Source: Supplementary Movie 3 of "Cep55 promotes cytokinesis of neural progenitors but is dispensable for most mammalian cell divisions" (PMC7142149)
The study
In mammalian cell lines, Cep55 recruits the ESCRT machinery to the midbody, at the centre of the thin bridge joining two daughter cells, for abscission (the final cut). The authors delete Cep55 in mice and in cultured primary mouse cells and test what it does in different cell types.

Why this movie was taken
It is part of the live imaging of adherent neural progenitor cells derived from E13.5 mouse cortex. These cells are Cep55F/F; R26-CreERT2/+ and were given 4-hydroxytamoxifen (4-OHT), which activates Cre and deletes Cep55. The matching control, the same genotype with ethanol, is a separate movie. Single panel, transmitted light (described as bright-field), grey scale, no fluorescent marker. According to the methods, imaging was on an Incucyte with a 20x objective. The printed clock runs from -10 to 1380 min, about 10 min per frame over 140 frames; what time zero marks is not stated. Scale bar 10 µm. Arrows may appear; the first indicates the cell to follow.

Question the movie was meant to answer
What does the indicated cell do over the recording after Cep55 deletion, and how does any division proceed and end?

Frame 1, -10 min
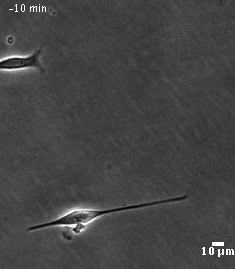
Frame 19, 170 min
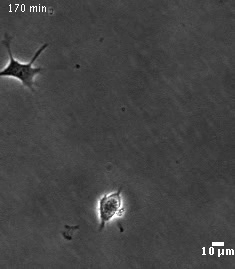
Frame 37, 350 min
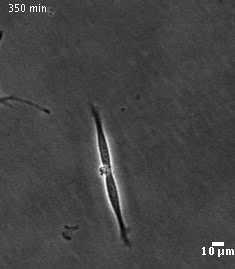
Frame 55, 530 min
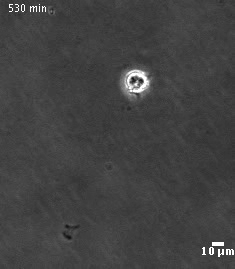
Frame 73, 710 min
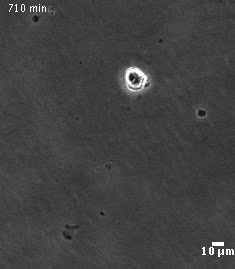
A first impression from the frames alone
The division reverses within about 20 min, earlier than an abscission defect would predict. Seen: two round lobes at 20 min, one compact body by 60 min; note 1 dates the single outline to 40 min. Established: ESCRT-mediated cutting normally follows a bridge stage often lasting an hour or more, so a pure cutting defect would be expected to leave a long-lived bridge first. Inference: the furrow or young midbody may have been unstable, pointing to a role in anchoring or stabilising the bridge, or the daughters simply pressed back together in a poorly attached state while still bridged.

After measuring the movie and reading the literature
Dividing brain progenitor rounds back up within minutes
In one filmed mouse brain progenitor treated to delete Cep55, two lobes become a single round outline again within 10-40 minutes, but the film cannot tell whether the halves merged or only pressed together, and a peer reviewer of the paper had already noted the quick return.

The movie has no membrane, nuclear or midbody marker, and only one Cep55-deleted progenitor division was available, so the tests needed to decide between merging and pressing together cannot be run.

The change of shape is real in that 1 cell. It is one round mitotic cell at 0-10 min, two round lobes at 20 and 30 min, and one outer outline from 40 min. Core spacing falls from about 13 to 8 to 5 um between 20 and 40 min. By 60-70 min aspect ratio is 1.04-1.09, with one core and an area close to the mother's. No frames are duplicated.

A bright internal line remains at 40 and 50 min and returns at 90-100 min. It could be two apposed daughters. A specificity check went against using it: the same index reached 37 in 6 of 25 usable frames of a neighbour with no scored division, 1 of 4 in the ethanol control, and 26 of 57 in the same body hours later. It proves neither reading.

The comparison movies, one cell each, partly weaken the timing argument. In the control-siRNA progenitor two lobes at 20 min became a pressed peanut at 30 min, then separated by about 90 min. That pair kept a notch; the deleted cell did not. The ethanol control had a waist at 70 min and a bridge by 80-90 min. The Chmp4B-depleted pair was also pressed together. The full return to a round outline was seen in 1 of 1 deleted cell and 0 of 3 others, too few to tie it to Cep55.

From about 160 to 330 min the deleted cell is flat with no visible boundary, which favours merging by then. It later stretches into two parts on a thin strand, recoils, and stretches again. Cytofission of a binucleate cell or a persistent link would both give this.

The paper's figure jumps from 30 to 360 min. A reviewer wrote that this cell quickly becomes binucleated without a bridge, and the authors amended the legend, while saying elsewhere that regression before the bridge is not seen in progenitors. Since 15.67% of ethanol progenitors also fail, and some deleted daughters stay connected up to 53 h, a general early role for Cep55 does not follow. PMC5823655 shows cells that look regressed but keep their membrane.

I put early regression at 48%, pressing together at 42%, projection at 10%. The shape change is confirmed, its cause is untested, and it had already been noticed.

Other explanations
1. The two poorly attached daughters stayed joined and only pressed together; they fused later or not at all (about 42%). For: line at 40-50 min; a control-siRNA pair pressed together equally fast (20 to 30 min) and later separated; the deleted cell put out processes only from about 130-160 min; later stretching and recoil. Against: the line is non-specific, no notch at 60-70 min, no boundary visible when flat.
2. Projection only, one daughter rolled over the other without change in contact (about 10%). For: the pair rotates between frames. Against: area returns to the mother's and a single flat cell follows.
3. Cep55 itself stabilises the young bridge: a causal version of the favoured reading, about 5%, contained in the 48%. Against: equal numbers of intercellular bridges in knockout and control cortex, some deleted daughters connected up to 53 h, and 15.67% of ethanol NPCs failing against 69.33% of deleted, so this one cell may be background (about 0.23 if additive; inference).

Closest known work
PMC7142149 (opened; source and its review file): same cell, quick binucleation noted by the reviewer, not timed.
PMC5823655 (opened), nearest independent paper: fibroblasts held in suspension have two closely placed nuclei and look regressed, yet septin-marked membrane persists and traction later separates them. Same: regression-like look that does not prove regression. Different: human fibroblasts, suspension, no deletion.
PMC9603694 (opened): review; Cep55 knockdown in HeLa delays abscission, then bridges regress; knockout brains have binucleate cells. Different: regression follows delay.
Choudhary et al. 2013, cytofission (PMID 23878225): not opened, known through checks.
Left as new: only the frame-by-frame timing in one cell.

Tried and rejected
Halo-inclusive solidity: insensitive, dropped. Bisecting-line index as a membrane marker: failed its specificity test and many frames were unusable, so it no longer supports either reading; my first draft favoured pressing together partly on this line and that preference is withdrawn. Core-component counts: threshold-dependent at 40-50 min, debris included at frame 6. A second division in the same field: mid-field cell at 1060-1110 min has a two-part interior but no clear division, so not counted. Searches returned no timed early collapse in Cep55-deleted neural progenitors; that is not proof of absence.

